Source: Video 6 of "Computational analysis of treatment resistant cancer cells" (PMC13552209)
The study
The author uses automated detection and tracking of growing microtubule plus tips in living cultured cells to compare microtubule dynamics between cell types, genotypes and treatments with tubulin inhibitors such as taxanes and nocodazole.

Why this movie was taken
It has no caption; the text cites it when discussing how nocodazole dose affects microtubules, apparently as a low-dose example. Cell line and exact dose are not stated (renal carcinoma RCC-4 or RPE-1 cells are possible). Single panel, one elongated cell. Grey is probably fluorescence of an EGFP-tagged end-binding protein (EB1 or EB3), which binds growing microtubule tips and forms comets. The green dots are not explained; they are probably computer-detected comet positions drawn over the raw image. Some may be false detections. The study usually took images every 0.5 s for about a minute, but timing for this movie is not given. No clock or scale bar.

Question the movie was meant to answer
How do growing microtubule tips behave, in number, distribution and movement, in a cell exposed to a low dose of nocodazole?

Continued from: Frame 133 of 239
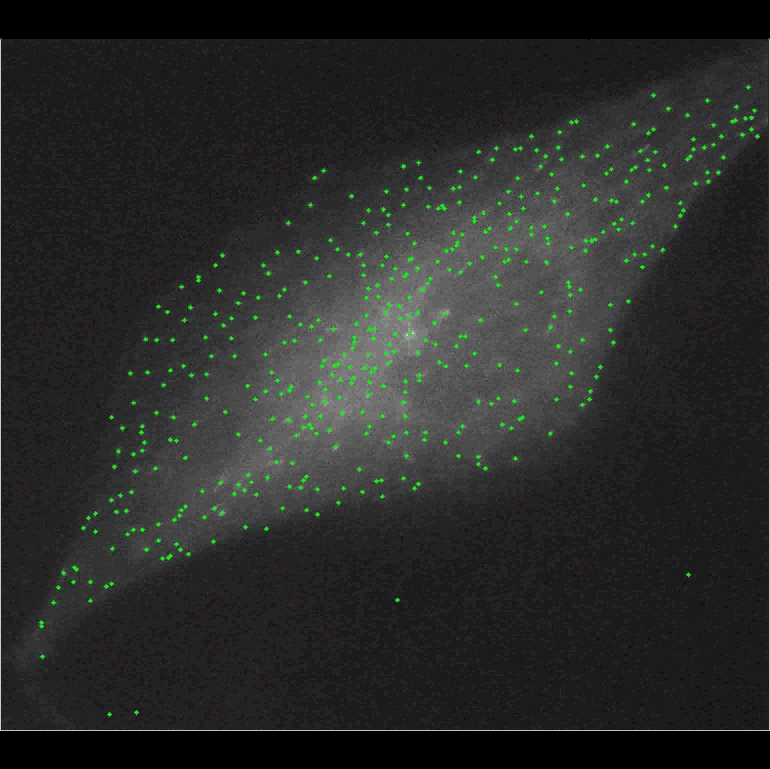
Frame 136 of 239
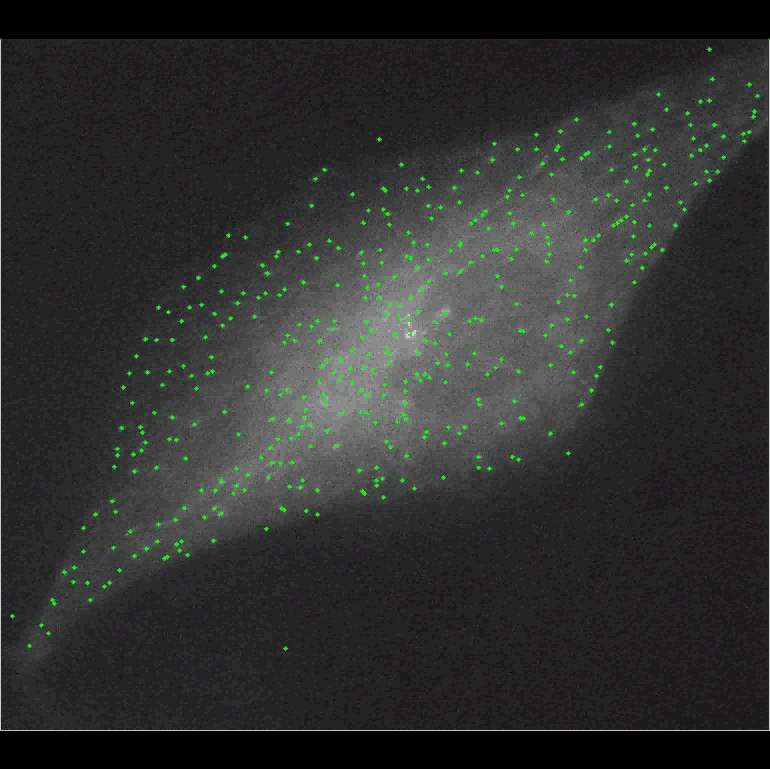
Part of the cell's microtubule array becomes easier to see in this single new image, probably 0.5 s later, an interval too short to show growth. Faint lines run from near the presumed centrosome toward the upper taper, and several marks fall in short rows along them. EB thinly bound along microtubules or bundles could produce these rows, so some detections may sample the sides of polymer rather than separate plus ends; several comets following one another along a shared track would look similar. Surviving aligned microtubules would fit a dose of nocodazole that leaves the network standing.

The core brightens and regains a short projection with puncta, as it has before. The background outside the cell brightens too, so improved image detail is likelier than new nucleation.

The oblique streak beside the core, a small spot in the body below the core and another toward the lower taper hold position, which over one image is uninformative about arrest.

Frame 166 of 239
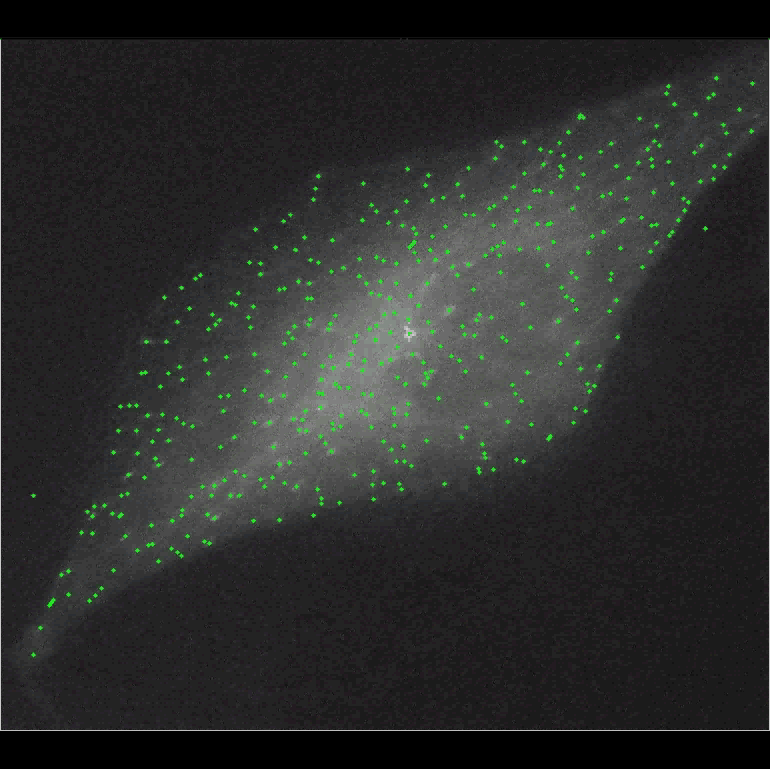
The cell's microtubule ends keep growing outward, slowly and steadily, over ten new images, about 5 s. The oblique streak beside the core stays visible throughout and advances toward the upper taper by a little over a third of its length. A spot that appears near the lower taper at about frame 145 also moves away from the core. Directed movement with retained EB fits plus ends whose caps are continually renewed; EB fixed on stable lattice should have stayed put, though sliding microtubules remain possible. The streak has now carried EB for about 14 s. In U2OS cells, 100 nM nocodazole cut mean comet lifetime from about 20 s to 3 s (PMC8657032), so this end, at least, is not being cut short so severely.

Very few marks repeat in place, and those displaced outward are about four times commoner than those displaced inward. Faint lines from near the core toward the upper taper recur, supporting surviving microtubules rather than a chance alignment at frame 136.

The presumed centrosomal core repeats earlier fluctuations, and detections dip midway and recover, without network collapse.

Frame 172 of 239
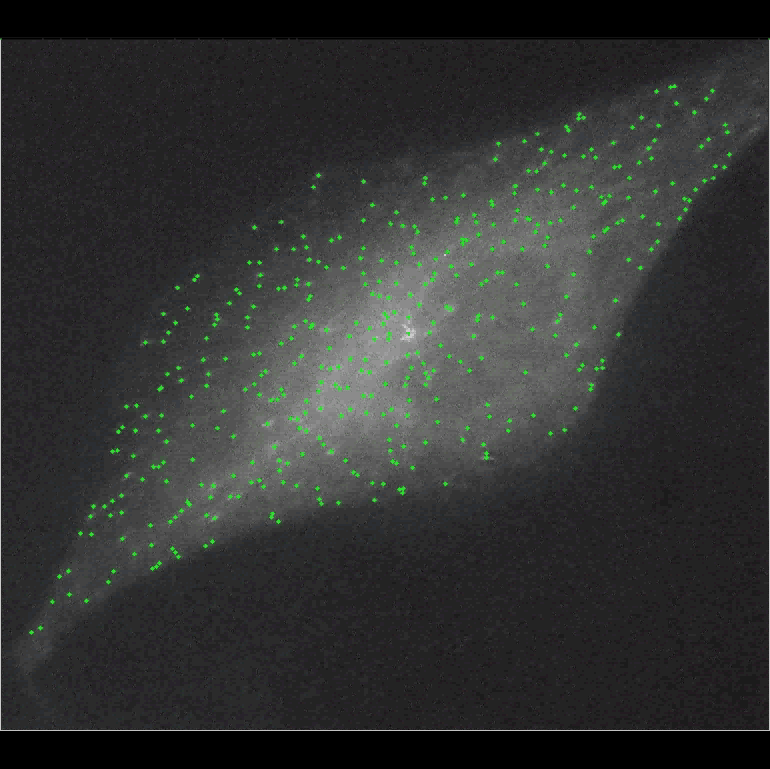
The cell's EB-marked sites move very little over two new images, about 1 s, as expected at the slow outward pace seen so far. A few marks near the edge now coincide with visible EB signal. A small bright streak lies at the rim of the flank lamella beside its mark. Short streaks are also discernible along the far edge of the upper taper and just inside the lower margin, where marks had already been recurring. At least some peripheral marks therefore probably report EB on microtubules near the cortex, which softens my suspicion of boundary artefacts but does not validate whole rows.

The oblique streak beside the core and the small spot toward the lower taper each shift outward by at most a small fraction of their length. The presumed centrosomal core brightens and regains a short projection, but the background brightens too, so this repeats earlier fluctuations rather than showing nucleation. Somewhat fewer marks remain, and those outside the cell vanish as well, so the drop does not establish catastrophe.

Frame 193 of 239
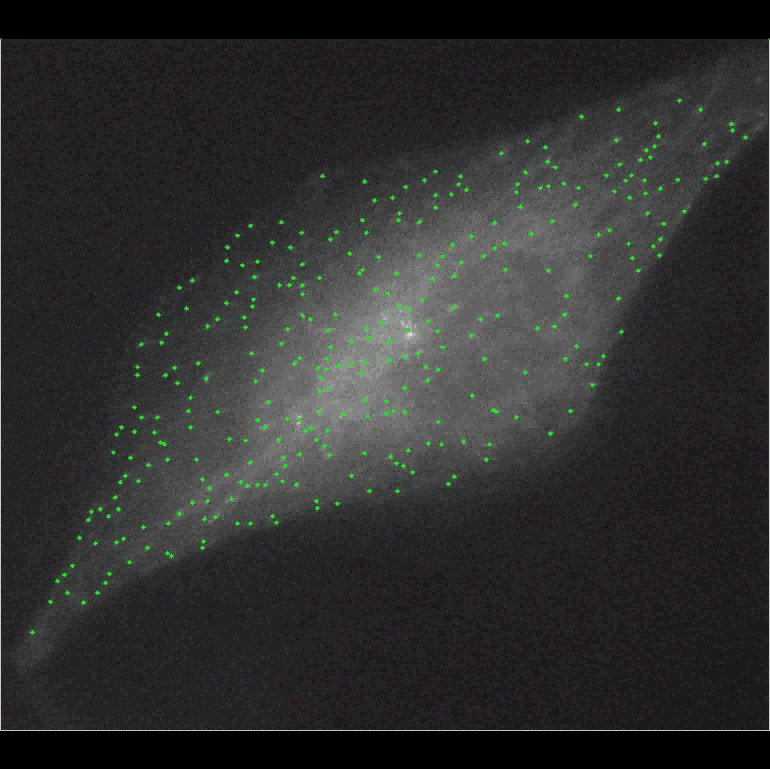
Microtubule ends in opposite halves of the cell grow outward together over seven new images, about 3.5 s. The oblique streak beside the core advances toward the upper taper by about a quarter of its length. The small punctum toward the lower taper moves a similar distance the other way and brightens. Each heads away from the core, which itself stays fixed, so whole-cell drift cannot explain them. Plus ends adding tubulin slowly fit best. In the flank lamella, nearly half the marks have a counterpart slightly nearer the edge, against very few nearer the centre.

Late in the interval, marks line up along a curved track from near the core into the upper taper. The track skirts a smoother, sparsely marked region that is probably the nucleus, so microtubules may be bending around it.

The core separates into a bright spot and smaller puncta, within its earlier fluctuations. Detections stay abundant until dropping at the end; with growing ends still visible, a sudden dip does not establish widespread catastrophe.

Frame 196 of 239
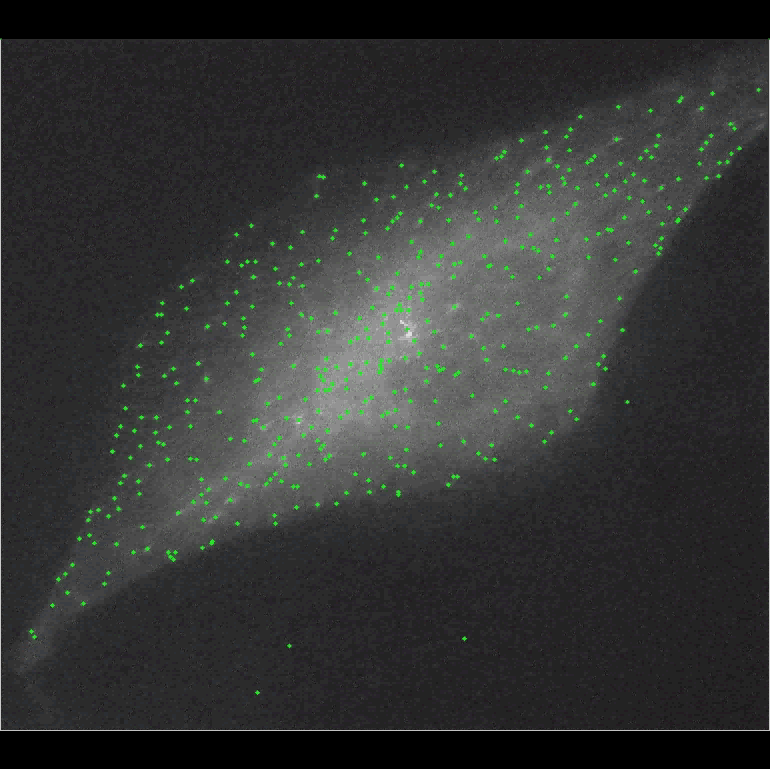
The cell's EB-bearing structures hold position over this single new image, probably 0.5 s, so the marked jump in detections cannot mean that hundreds of microtubules have started growing anew. Marks multiply through the body and upper taper, but isolated ones also return outside the cell and the background brightens, so weak signals are probably crossing the detection threshold. This supports reading the dip at frame 193 as a detection change rather than catastrophe.

The punctum toward the lower taper, the oblique streak beside the core, the core's paired bright spots and a small spot in the flank lamella all remain visible. At the slow pace of this cell's ends no movement would be expected in one image, so their stillness does not weaken the case for growth.

New marks, including a short row, enter the smoother region that is probably the nucleus. Microtubules passing over or under it could bind EB there, but without clear streaks false detections are as likely.

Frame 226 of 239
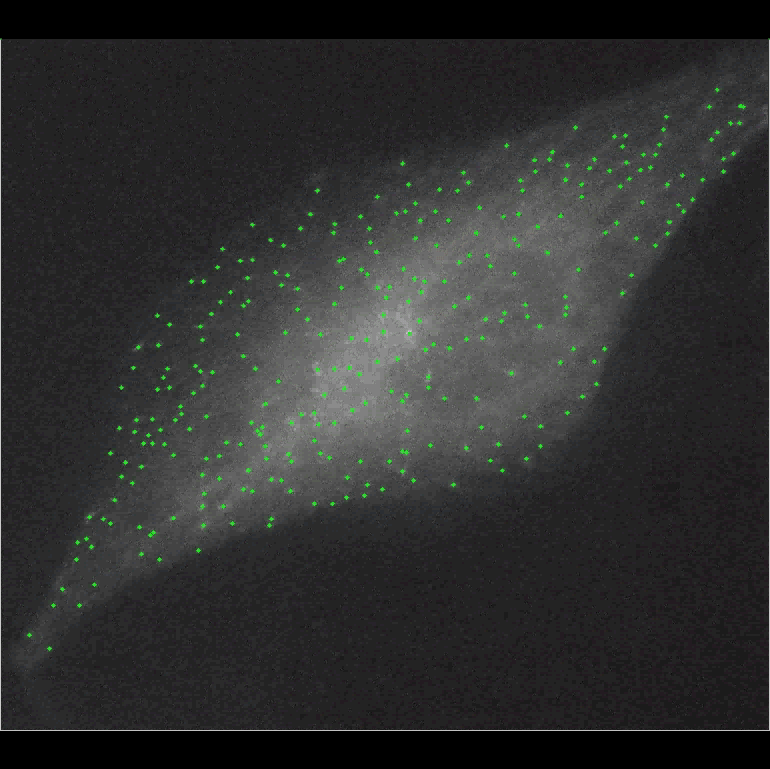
The cell's detections rise and fall together over ten new images, about 5 s, while tracked microtubule ends keep creeping outward. Catastrophe and rescue strike individual microtubules more or less independently, yet detections thin across the whole cell, recover within a second or so, and thin again at least twice more. Shared changes in focus or signal are likelier than repeated collapse and regrowth. Meanwhile the punctum toward the lower taper dims but continues away from the core, and marks displaced outward are about five times commoner than those displaced inward. The oblique streak beside the core advances a little farther before it fades after about frame 217; EB release after growth stops or defocus could explain that.

The presumed centrosomal core sends out short radiating arms around frames 199 to 211, compatible with EB on microtubules growing out of a centrosome. The core then dims into a faint radial pattern. EB could have left it, but fine detail blurs with it, much as at frame 19.

At the lamella rim, a small EB-bearing streak stays visible near the edge.

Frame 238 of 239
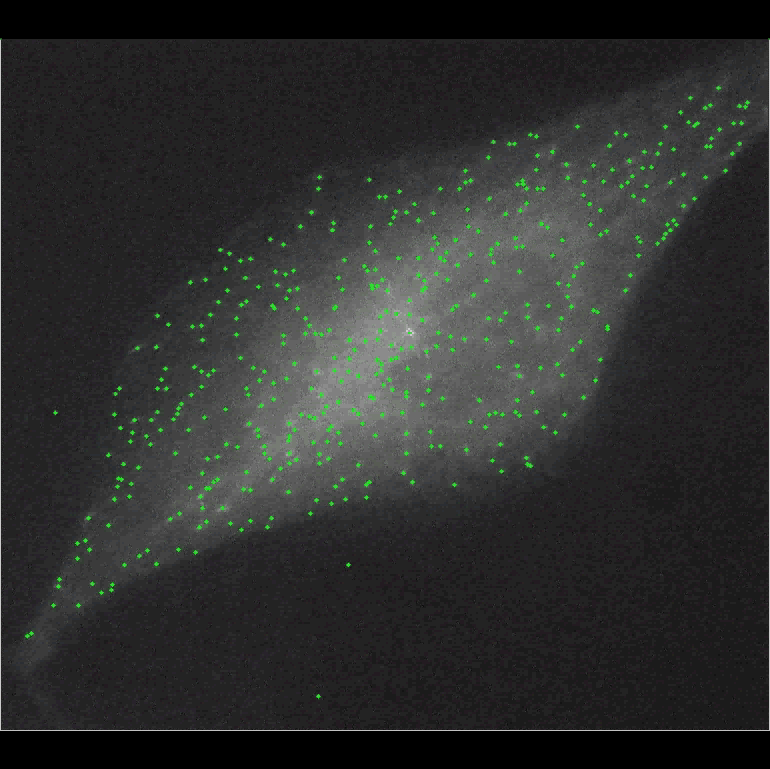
The cell's presumed centrosomal core still retains EB: a compact bright patch stands out again within four new images, about 2 s, and stays in place. Its fading at frame 226 was therefore probably dimming or defocus rather than microtubule loss. Detections also recover across the cell, thin once more and return, with strays outside the cell, so these swings still look shared rather than like separate catastrophes and rescues.

Outward movement continues. Marks displaced slightly outward are about three times commoner than those displaced inward, and a few EB spots in the smoother region that is probably the nucleus creep away from the core. Microtubules passing over or under the nucleus could be adding tubulin there, although sliding remains possible.

Overall, the cell shows many EB-bearing ends growing slowly away from the centrosomal region, a minority of stationary sites and no sustained collapse. That fits a dose of nocodazole that spares much of the network and leaves plus ends growing. Whether the drug slowed them cannot be settled without an untreated control and a scale, and false detections still inflate the count.

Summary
The cell's microtubules grow when tubulin dimers join their plus ends. The tagged EB protein binds the new GTP-like cap, so moving comets report growth. Nocodazole binds dimers and can limit this. Each image is shown for three frames, so the movie holds 80 images, about 40 s at the study's usual 0.5 s interval, which is unconfirmed. Throughout, EB-marked ends crept away from a fixed central core. A streak near the core advanced until it faded after frame 106 (about 18 s), and a lamella streak moved toward the margin while dimming from about frame 121 (20 s). A streak beside the core appeared near frame 73 (12 s) and advanced toward the upper taper by more than its own length before fading after frame 217 (36 s). Near the lower taper, another spot moved the opposite way from about frame 145 (24 s). Faint lines into the upper taper suggest surviving microtubules. The core kept its place but varied in shape and brightness. Shared swings in detection suggest focus or threshold changes, not repeated collapse and regrowth.

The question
The movie answers this partly. Several hundred detected sites reach both tapers and the flank lamella, with no sustained loss. Most that can be followed grow slowly and radially: of mark tracks lasting at least ten images, about 69% move outward, 6% inward, and 7% hardly move. Shuffling the image order removes most of this bias. So the drug, if present at low dose, has neither dismantled the network nor arrested most ends. Slowing is unproven. Two other movies of the study shown at the same size, with unstated conditions, have similar outward displacement per image. In HT1080 cells, 30–50 nM nocodazole lowered mean growth speed only from 329 to 236 nm/s, while higher doses left comets nearly stationary (PMC8606533). Scale, dose, timing and an untreated cell are missing, some marks are false or edge features, very fast comets could have been missed, and catastrophe was never directly visible.

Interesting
1. Ends crept outward in many directions at once while the core stayed fixed (whole movie). They may be growing slowly, or whole microtubules may slide. Movement: sure; growth: fairly sure. Photomarked tubulin would help: lattice marks move during sliding but stay put while a tip grows. Washout in the same cell would show whether nocodazole sets the pace.

2. A row of EB spots beside the core advanced early, then stood still yet kept EB for several seconds (about frames 28–73). In other cells EB decorates a site for about 2 s (PMC8606533), so this may be a very slowly renewed cap or EB on stable lattice. Stall: fairly sure; cause: unsure. Tubulin co-imaging and photobleaching of the spots would separate fixed from exchanging EB.

3. A compact EB focus with changing projections held its place, and comets moved away from it. It is probably a centrosome with microtubules growing from it, though an aggregate may contribute. Position: sure; identity: fairly sure. A live centrosome marker would test identity, and z-stacks would show whether its fluctuations are defocus.

